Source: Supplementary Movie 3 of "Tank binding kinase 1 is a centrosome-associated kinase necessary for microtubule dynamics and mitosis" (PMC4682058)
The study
The authors examine whether TBK1, a kinase known mainly from innate immune signalling, has a role in cell division. They use inhibitors, knockdown, imaging and biochemistry in cultured human cells, mostly lung cancer lines.

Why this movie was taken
It is one of a set of live recordings of H460 human lung cancer cells, alongside an untreated control and cells given another TBK1 inhibitor, BX795. Here the cells received the TBK1 inhibitor MRT67307 (5 µM in the caption; the Methods give 2 µM for live imaging). Single grey panel, described as phase contrast, with no fluorescent marker, so DNA and spindles are not labelled. 20x 0.5 NA objective, 37 °C, 5% CO2. Images were captured every 5 min for 48 h, but the file is a shorter representative clip of 150 frames; which part of the recording it covers is not stated. No clock or scale bar is visible in the first and last frames.

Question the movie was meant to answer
How do H460 cells behave over time, including any divisions, when TBK1 is inhibited with MRT67307?

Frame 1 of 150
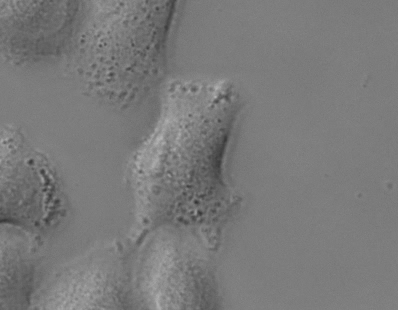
These are H460 lung cancer cells, an adherent epithelial line growing in small patches, and every cell in view is attached and spread, so none appears to be in mitosis. The central cell sits at the open edge of its patch, gripping the substrate through a broad body and short, ragged protrusions at its lower corners, where it meets two neighbours. Spread shape fits interphase but cannot separate G1, S and G2, and the nuclei are too faint here to help.

Dark granules crowd the central cell's lower cytoplasm and line one margin of the cell to its left. They are probably lysosomes, endosomes or lipid droplets; without a marker, or an untreated cell beside them, they cannot be credited to the drug.

Normally such a cell loosens its adhesions at mitotic entry, rounds up as its actomyosin cortex stiffens, aligns chromosomes on a spindle, then furrows and respreads as two daughters. The experiment asks whether that sequence, and its timing, survive TBK1 inhibition. MRT67307 is known also to hit IKKε, ULK1/2 and SIKs, so a defect here would not by itself implicate TBK1. With DNA and spindle unlabelled, rounding, furrowing and respreading will be the main readouts.

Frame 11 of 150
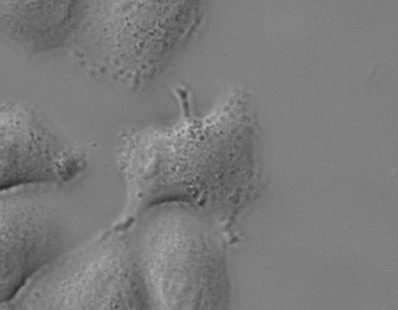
The central cell is repolarising toward the open substrate, an interphase migration behaviour with no sign of mitotic rounding. Its broad far end narrows first. Then the taut, inward-curved free margin gives way to a ragged lamella that spreads outward, while the old end thins to a slender retraction fibre still stuck at its tip. Narrowing before spreading suggests that myosin II contraction and adhesion loss at the old front came first, with Rac- and Arp2/3-driven actin assembly then building the new one. This takes roughly 50 min if the clip keeps the 5-min interval.

The cell stays tethered to its neighbours by thin processes, and its edge bows into a smooth arc above one of them, probably an actin cable under tension.

The cell to its left gathers its granular margin into one pointed tip, and the upper cell's free edge also advances. Adhesion turnover and motility therefore continue under MRT67307, though without a control here their rates cannot be judged normal.

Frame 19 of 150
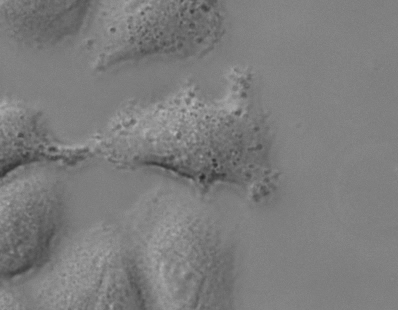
The central cell swaps partners: it pulls free of the cells below it and joins the cell to its left. Its tether to the lower-left neighbour lets go first and recoils into a short stub by frame 14. The old retraction fibre is resorbed by about frame 15, and the other lower process comes loose around frame 18. Such quick recoil suggests adhesions yielding to actomyosin tension.

Meanwhile the left cell's granular tip and the central cell's near end extend toward each other, meet around frame 18 and form a thin bridge. This looks like a midbody bridge between daughters but is not one, because the two cells were separate beforehand. Whether cadherin junctions form there cannot be seen.

New ragged protrusions on the central cell's upper edge point to renewed actin assembly. The upper cell instead draws its lower edge into a smooth concave margin ending in a tail, reversing part of its earlier advance. No cell rounds up, so this remains interphase motility under MRT67307.

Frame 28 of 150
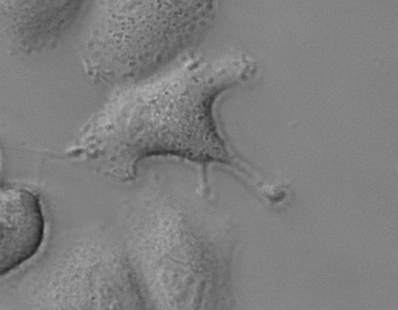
The central cell's new partnership fails within about 10 min because the left cell pulls back. Between frames 19 and 21 the left cell's granular tip retracts sharply and the bridge parts, leaving a beaded end on the central cell and later only a fine thread. The left cell keeps contracting and has almost left the view by frame 25. Its adhesions and this contact evidently yielded to contractile tension. The upper cell resorbs its tail, spreads a broad lower edge and meets the central cell around frames 25–27.

Over the same frames the central cell loses the lamella it had built toward open substrate. The margin bows inward between two surviving adhesions, one at the end of a long retraction fibre. This fits myosin II contraction outpacing Rac-driven protrusion; whether contact with the upper cell triggers it is a guess.

The cell just below the left cell is thick, with a fringe of fine fibres, at frames 25–27, then becomes compact and sharply refractile within one frame, by frame 28. Untreated H460 cells in this study change this abruptly when they cleave, so a mitotic cell is possible under MRT67307. Retraction or detachment could look similar, and much of the cell lies out of view.

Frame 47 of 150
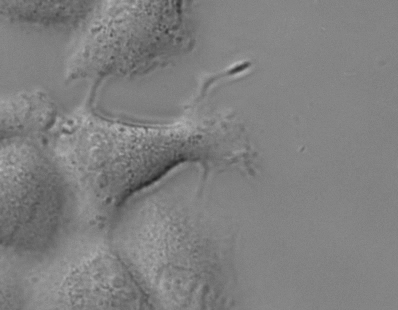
The central cell trades its upper contact for the cells beside and below it while building a new front toward open substrate. Its lower-left margin spreads first, and it regains contact with the left cell around frame 37. Between frames 37 and 41 its junction with the upper cell peels open from the free edge. Smooth, curved margins suggest contractile tension, and by frame 47 only a thin tether remains.

Its upper arm has meanwhile thinned to a retraction fibre, and a ragged lamella grows out between the two old adhesions from about frame 37. The lower adhesion is lost as a separate structure by frame 47, and the upper fibre now bends, suggesting slack. Local Rac–Arp2/3 actin assembly probably drives this renewed advance.

The compact cell below the left cell has an indented, irregular margin at frame 29, becomes a smooth dome at frames 30–32, then softens and spreads from frame 33. It was sharply refractile for only about 25 min, whereas daughters of untreated H460 cells keep steep edges for longer. Cleavage that began and reversed would fit this sequence, as would a cell that briefly contracted and respread; with most of it out of view neither can be confirmed. The central cell remains in interphase.

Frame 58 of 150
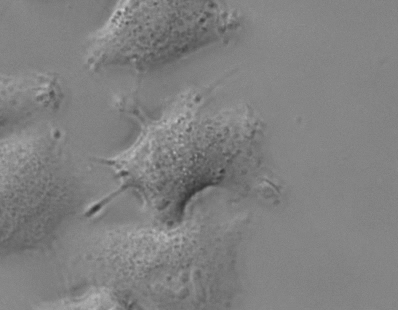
The central cell completes a migration step: its front advances first, then its rear lets go and the body moves toward open substrate. The lamella gains most of its ground by about frame 51 and then largely holds. Between frames 54 and 56, roughly 10 min if the 5-min interval holds, the rear parts from the left cell and snaps inward, leaving short spikes and a taut retraction fibre still anchored at its tip. This order fits myosin II tension building against old adhesions until they yield.

The old upper fibre shortens, and the cell margin fills in around its base. A small new protrusion reaches the upper cell around frame 53, apparently replacing the earlier tether, but soon thins to a thread. A fresh pointed contact on the lower neighbour persists and broadens. That neighbour seems to spread sideways as the lower-left cell withdraws.

The central cell becomes more compact, but its lamella and anchored processes argue for rear retraction, not mitotic rounding. There is still no division to assess.

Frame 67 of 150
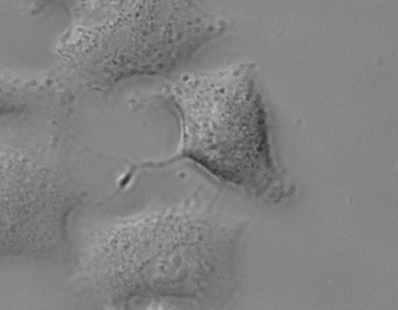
The central cell gives up its lower contact and pulls its body away from the patch's lower cells, shifting its hold toward the upper cell. Its broad foot on the lower neighbour is withdrawn between frames 59 and 61, leaving several fine retraction fibres that thin out by frame 67. Meanwhile its upper side spreads until one corner meets the upper cell, which has itself spread downward and joined the left cell around frame 61.

The rear margin becomes a smooth arc, consistent with actomyosin tension between anchored corners. The swollen end of the long fibre creeps toward the cell, trailing a thread. By frame 67 the fibre is kinked where another strand joins it, so its anchor is probably yielding gradually.

The front lamella largely disappears, leaving a steep, straight edge pinned at the lower corner. The cell looks thicker and more contracted, which could precede mitotic rounding, but its angular, anchored outline still favours interphase retraction.

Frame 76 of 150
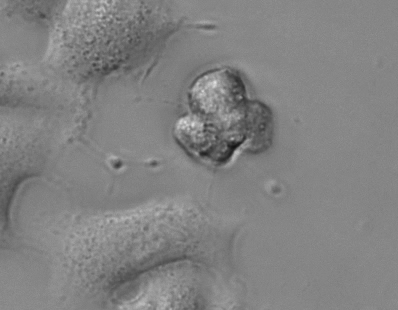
The central cell now enters what is very probably mitosis, then abruptly abandons its spherical shape. It first sheds its anchors: the long fibre breaks into beads left on the substrate by frame 69. Between frames 70 and 71 its front foot and upper arm collapse to thin processes, and the body is nearly spherical by frame 73. Fine retraction fibres remain, as expected when adhesions disassemble while RhoA–myosin II stiffens the cortex. In hindsight, the contraction I assigned to interphase at frame 67 was probably already leading into rounding.

The cell is still a smooth sphere at frame 75, but by frame 76 it has at least three unequal lobes separated by deep clefts. A normal division makes one furrow, so this suggests several furrows from a multipolar spindle. Violent cortical blebbing, including early apoptosis, could look similar. Only about 25 min separate rounding from lobing, and with spindle and DNA unlabelled, chromosome alignment cannot be assessed. Whether the lobes separate, fuse or fragment should help distinguish these.

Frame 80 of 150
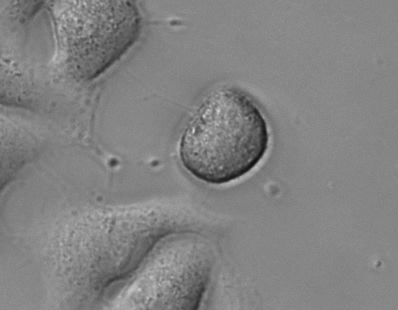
The central cell attempts to divide and fails: its clefts regress and the lobes merge back into one undivided cell. At frame 77 it has four lobes set apart by deep clefts. By frame 78 those on the open-substrate side have nearly flattened, leaving one sharp cleft facing the patch, which shrinks to a notch at frame 79 and is all but gone by frame 80, about 15 min later. Untreated H460 cells in this study instead make one furrow and two daughters that stay apart.

This orderly reversal, with no fragments shed, weakens the apoptosis reading and favours furrows that ingressed without completing, probably from a multipolar spindle, then relaxed as RhoA–myosin II contraction faded. Vigorous cortical blebbing that subsided is still possible. If chromosomes did segregate, the cell should now be multinucleate or polyploid, but no nuclei can be resolved.

It remains thick and has not respread. The upper cell meanwhile retracts its free edge into a taut margin, which alone does not establish mitotic entry. Below, another cell pushes up beside the broad lower cell and displaces it sideways, so it now becomes the nearest lower neighbour.

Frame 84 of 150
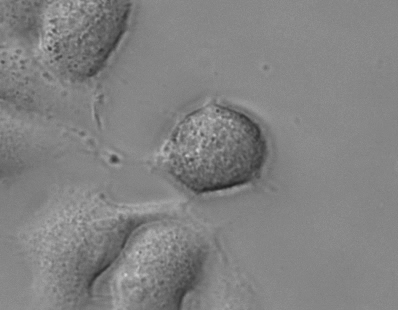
The central cell starts to re-adhere as a single body, which is how a cell leaving mitosis behaves, only here without a partner daughter. Its outline is still smooth and rounded at frame 81. Around frames 82–83 its patch-facing side reaches the nearer bead along the old retraction path and takes it in. By frame 84 that side is a granular, ruffled foot, a small peak stands on the upper edge, and a lower corner touches the lower neighbours. The straight margins between these points suggest new adhesions bearing tension. In other cells, falling Cdk1 activity lets integrin adhesions reassemble, often along retraction fibres that guide respreading; that probably operates here.

No furrow reopens and nothing is shed over this roughly 20 min, which further weakens apoptosis and supports failed cytokinesis. The far side remains thick, so respreading is only beginning, and nuclear number still cannot be read. Whether MRT67307 caused the failure cannot be judged from one cell.

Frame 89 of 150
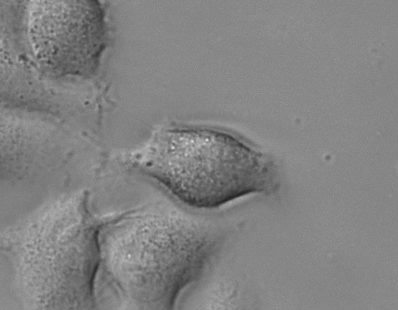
The central cell re-spreads from two opposite ends, so mitotic exit continues in one undivided body. Its patch-facing foot follows the old retraction path first, joining the remaining bead around frame 86 and extending a process to the left cell's margin by frame 87, then widening into a granular foot. On the open-substrate side, the rounded edge flattens into corners around frame 86 and puts out a ragged lamella by frames 87–89. Reassembling integrin adhesions and local Rac–Arp2/3 actin assembly probably drive both fronts. No cleft reopens in it, and its middle remains thick, with nuclei unresolved.

The upper cell, which had been contracting, may now repeat the same failure. Its free edge becomes steep and refractile at frame 85, bears a cleft at frame 86, is smooth again by frame 87 and sends out ruffles by frame 89, with no boundary left where the cleft was. This resembles a furrow that began and regressed within about 10 min, but it never became a clear sphere and part of it lies out of view. A brief cortical contraction is the alternative.

The central cell's lower corner lets go around frame 88, and the band that the broad cell, now at lower left, had reached toward it pulls back into a spike and taut strands.

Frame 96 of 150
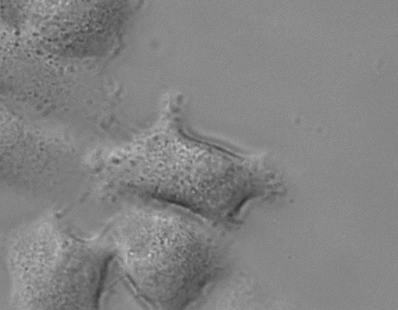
The central cell flattens and rebuilds an interphase-like shape as a single body, about 80 min after its clefts closed if the 5-min interval holds. The patch-facing foot leads. It sends ragged processes toward the left cell by frames 90–91, then fills in between them by frame 94 as dark granules spread into it. This spreading of cytoplasm and organelles fits adhesion and actin assembly as cortical tension falls.

The lower flank straightens against the lower neighbour by about frame 93. An upper arm emerges at frame 94 and lengthens, while a lower corner is drawn out by frames 95–96, with a concave margin between it and the open-substrate foot. The cell is thus becoming multipolar in outline, which says nothing about its spindle or nuclear number. Nuclei remain unresolved, so failed cytokinesis is better supported but multinucleation is not shown.

Below, the lower-left cell's spike shrinks and its strands give way to a smooth arc as the lower neighbour spreads, suggesting their shared margin is being remodelled.

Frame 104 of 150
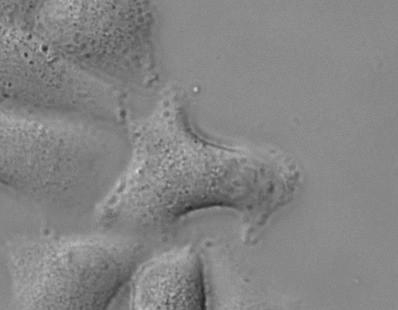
The central cell now spreads into a flat, three-armed, interphase-like shape, still as a single body about 2 h after its clefts closed if the 5-min interval holds. Its patch-facing foot ruffles until frame 101, curling briefly into a ring, probably a folding actin ruffle. By frame 103 the foot has become a straight, slanting edge against the left cell, which appears to advance to meet it. The upper arm widens at its base and comes close to the upper cell's ragged tip, while the open-substrate lamella broadens.

The lower neighbour contracts quickly between frames 97 and 99, then draws away from the central cell by frame 103. The central cell's underside becomes a smooth concave arc, as expected of a contractile edge strung between adhesions. The neighbour's narrowed, steeper body could precede mitotic rounding, but its pointed outline favours retraction for now.

Adhesion and motility have therefore recovered after the failed division; the central cell's nuclei remain unresolved.

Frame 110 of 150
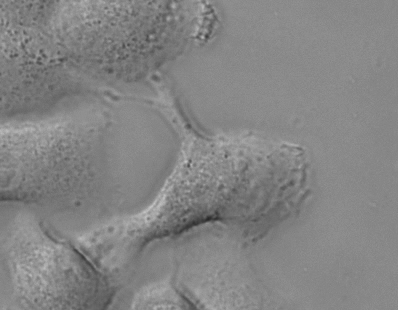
The central cell polarises again toward open substrate, showing that front-rear migration has resumed after the failed division. Its edge parts from the left cell within about 10 min (frames 104–106) and bows into a smooth, deepening arc, consistent with actomyosin tension between remaining anchors. The upper arm narrows to a forked tether, with one branch on the patch's upper-left margin and the other meeting the upper cell around frames 109–110.

The patch-facing foot instead extends to the lower-left cell, and from about frame 108 a sharp boundary forms where they abut, though junctions cannot be confirmed. Meanwhile the open-substrate lamella broadens. Curved ridges behind its edge around frames 106–107 are probably actin ruffles, and should not be read as extra nuclei.

The lower neighbour's steep body lowers while a thin sheet spreads beside it toward the central cell, arguing against the mitotic rounding I considered at frame 104. The upper cell also pushes a ruffling front outward, so protrusive activity continues under MRT67307. The central cell's nuclear number remains unresolved.

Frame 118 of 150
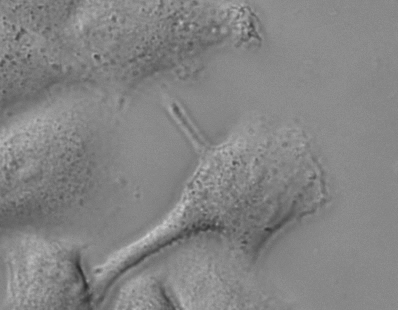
The central cell converts its patch-facing foot into a trailing tail, giving it a clear front-rear axis as it migrates away from the patch. The foot's junction with the lower-left cell begins to peel around frames 113–114, leaving short strands across a widening gap. By frame 117 the foot has become a narrow, straight tail, still reaching the crevice beside the lower neighbour. The contact I described at frame 110 was therefore short-lived. Rear myosin II contraction pulling on weakening adhesions would explain this roughly 20-min collapse.

The upper tether loses its side branch between frames 113 and 114, then separates from the upper cell by about frames 117–118, leaving a straight stub. Meanwhile the lamella advances modestly over open substrate, probably through Rac–Arp2/3 actin assembly.

The upper cell also stretches into a pointed front whose tip ruffles again by frame 117. About 3 h after the failed division, the central cell stays undivided and motile under MRT67307; its nuclei remain unresolved.

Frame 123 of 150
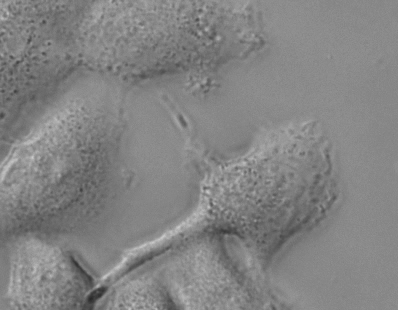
The central cell keeps migrating toward open substrate by moving its body forward while its rear attachments stretch and thin. The granular cytoplasm shifts out of the base of the tail, which narrows steadily. By frame 123 the tail's far end is a dark, compact knob still lodged between the lower cells, so adhesion there probably has not yielded. The upper stub likewise thins from about frame 121 into a faint, beaded fibre with ragged membrane at its root, and the flank beside it bows inward. Myosin II contraction drawing cytoplasm forward against persistent adhesions would explain both. The ruffling lamella gains only a little ground, and its upper corner becomes more pronounced.

From about frame 121 a curved, lens-shaped outline appears where the central cell's underside meets the lower neighbour, either a small gap or a membrane fold. The left cell spreads toward the vacated space, and the upper cell's lower edge sends out a ruffle that becomes a granular tuft by frame 123.

No cell rounds up, and the central cell's nuclei remain unresolved.

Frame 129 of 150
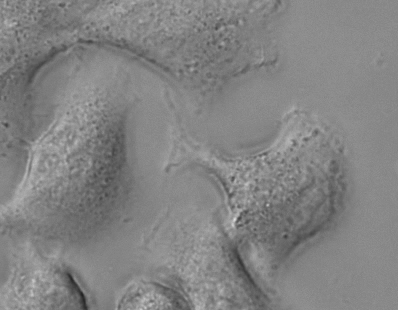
The central cell completes another rear release: its tail detaches from the crevice between the lower cells by frame 124, trailing a fine thread at frame 125, and retracts into the body by about frames 127–128. Losing the last strong rear adhesion lets stored tension and myosin II contraction shorten the tail over roughly 15–20 min. The dark knob is probably gathered tail cytoplasm and membrane, and it merges into the rear margin.

The rear then bows inward. The upper process, thinning at frame 123, instead persists and builds a small forked web by frame 129, so local actin assembly has probably restarted there. The front gains little ground apart from its upper corner.

The lower neighbour spreads a thin sheet into the vacated space from about frame 126, while a compact cell beside it gains a sharply curved outline. That could be early rounding, but most of it is out of view. The left cell peels from the upper-left cells, leaving fine strands across a widening gap.

The central cell remains undivided and motile, its nuclei unresolved.

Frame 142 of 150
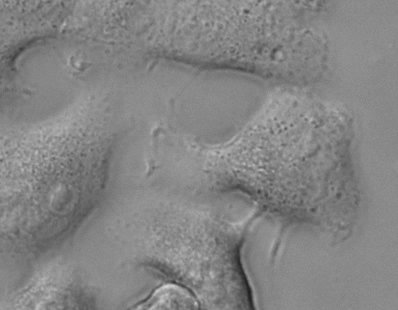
The central cell swings its advance from open substrate back toward the upper cell. It first lets go below: its lower corner is drawn out by frame 135, and by frame 138 the margin has pulled up, leaving retraction fibres. Its upper corner broadens meanwhile and reaches the upper cell around frames 138–140. Rear release feeding a new protrusion would fit, though junctions cannot be confirmed.

The upper cell's granular tuft holds round vesicles around frames 135–140, probably macropinosomes formed by closing ruffles. It flattens into a broad front by frame 142, as the arched margin below straightens.

The left cell leans away and flattens, exposing a smooth oval body within curved outlines, possibly a nucleolus in its nucleus or a large vacuole.

The compact lower cell keeps a rounded, granular outline until frame 141, about an hour if the 5-min interval holds, then within one frame becomes a narrower, refractile peak with a sunken shoulder. So abrupt a change after prolonged rounding could be the start of cleavage, but only the cell's top is in view, so contraction cannot be excluded. The central cell stays undivided, its nuclei unresolved.

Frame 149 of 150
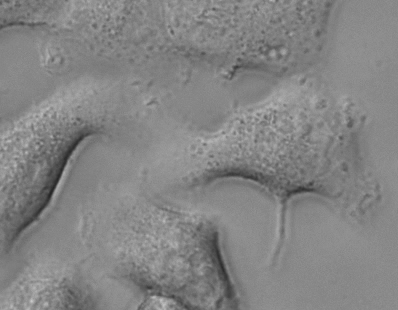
The cells keep remodelling their shared margins by retraction and spreading, with no clear new mitosis. The left cell changes fastest: between frames 145 and 147 its flat, diffuse edge becomes steep and smooth and pulls back from the lower neighbour. Myosin II contraction after adhesions weakened probably explains this. The oval body inside it fades as the cell thickens, so its identity stays unresolved. The lower neighbour meanwhile shows a ragged, ruffling sheet facing the widening gap, suggesting local actin assembly.

The central cell loses its thin lower tether after frame 145. Its underside tightens into two arcs meeting at a retraction fibre, which is still anchored, while its lower front corner ruffles and advances and its contact with the upper cell persists.

The compact lower cell never shows a furrow, but lies mostly out of view. Nearly 6 h after its clefts closed, if the 5-min interval holds, the central cell remains one motile body. That supports failed cytokinesis under MRT67307, but neither multinucleation nor the drug as cause is shown here.

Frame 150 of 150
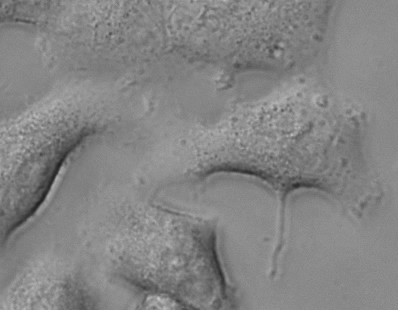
The cells make only small adjustments in this last interval, so the clip ends with ordinary interphase remodelling and no new division. The contact between the central cell's patch-facing foot and the lower neighbour loosens: a clear, lens-shaped gap with a thin rim opens between them, probably as tension peels the overlapping edges apart. The central cell's underside keeps its two taut arcs and anchored retraction fibre, while its front corner still ruffles. The lower neighbour's ruffle facing the left cell has gone, and the upper cell's pointed lower tip becomes a granular tuft, as expected of short-lived actin protrusions. The left cell's steep margin barely moves, so its fast retraction has slowed.

Over the whole clip, the central cell probably entered mitosis under MRT67307, formed several clefts, reversed them and returned to migration undivided. Up to three neighbours, all partly out of view, changed shape abruptly in ways that could also be attempted cleavage, but none can be confirmed. Untreated H460 cells in this study split into two daughters, so the failure is abnormal. A multipolar spindle and multinucleation remain inferences, and assigning the failure to TBK1 needs more cells and labelled DNA and spindles.

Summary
H460 cells move by assembling actin-driven fronts, holding through adhesions and pulling their rears free by contraction. To divide, a cell normally releases most adhesions, rounds, segregates chromosomes, furrows and respreads as two daughters. At 5 min per frame, if no frames were skipped, the clip lasts about 12.4 h. For nearly 6 h the central cell migrated and repeatedly exchanged neighbour contacts. It then shed its anchors and rounded (frames 70–73, about 5.8–6.0 h), became deeply lobed (76–77, about 6.3 h) and merged back into one body (80, about 6.6 h). This most probably was mitosis followed by failed multi-furrow cytokinesis, although violent cortical blebbing is not excluded. The cell re-adhered from frame 84 (about 6.9 h), was flat by frame 104 (about 8.6 h), and migrated with a long tail that released by frames 124–128 (about 10.3–10.6 h). It was still one motile body at frame 150. Three neighbours, each partly out of view, may also have attempted cleavage: one below the left cell (28–32), the upper cell (85–87, with a cleft at 86) and one at the lower edge (from 142).

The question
The movie answers the question partly. Under MRT67307, H460 cells stay attached, ruffle, migrate and remodel contacts (for example frames 58, 118 and 150). The one rounding event fully in view produced no daughters: the cell rounded at frames 70–75, formed several clefts at 76–77, lost them by 80, and respread undivided from 84 to 104. In the study's untreated H460 recording, four divisions followed closely each made one furrow and two daughters that stayed apart. Under BX795, two cells instead cleaved into three or more lobes, some of which merged again. This supports failed multi-furrow cytokinesis as an abnormal outcome, possibly from a multipolar spindle. Multipolar cytokinesis and multinucleate cells are also known from HeLa cells lacking TBK1 (PMC10702366), so loss of TBK1 activity is a plausible cause. It is not proven here: the clip shows neither spindle poles, chromosome segregation nor nuclear number, covers few cells, and MRT67307 also inhibits ULK1/2 (PMC4416842). ULK1 inhibitors, including its close analogue MRT68921, can themselves disorganise spindles (PMC7609780).

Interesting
1. The cell cleaved about 25–30 min after rounding began. Untreated H460 cells cleaved about 6–8 frames (30–40 min at the stated interval) after their nuclear outline was lost. The two starting points are not identical, but the drug caused no obvious long arrest in this cell, nor clearly premature exit. HeLa cells in the study's MRT67307 recording behaved differently, staying round for roughly 25–30 frames before exiting undivided. The response may therefore depend on checkpoint strength or cell type. Confidence is low with so few cells; labelled histone and cyclin B, with a nocodazole challenge, in both lines would test this.

2. The clefts regressed unevenly: the open-substrate side smoothed first, while the patch-facing cleft persisted longest (frames 77–80). Residual adhesion or uneven RhoA activity might stabilise one furrow. The order is fairly secure, the cause speculative. Active RhoA, anillin and midzone reporters on micropatterned substrates could separate these causes.

3. The cell respread first along its old retraction path, taking in beads it had left behind (frames 82–86), then regained front-rear polarity (104–128). Adhesion memory may survive failed division, and polarised migration may not require successful cytokinesis. I am moderately confident of the path reuse, less so of memory. Tracking integrin and paxillin, cutting retraction fibres by laser, and comparing normally dividing cells and cytokinesis-blocked controls would test both.

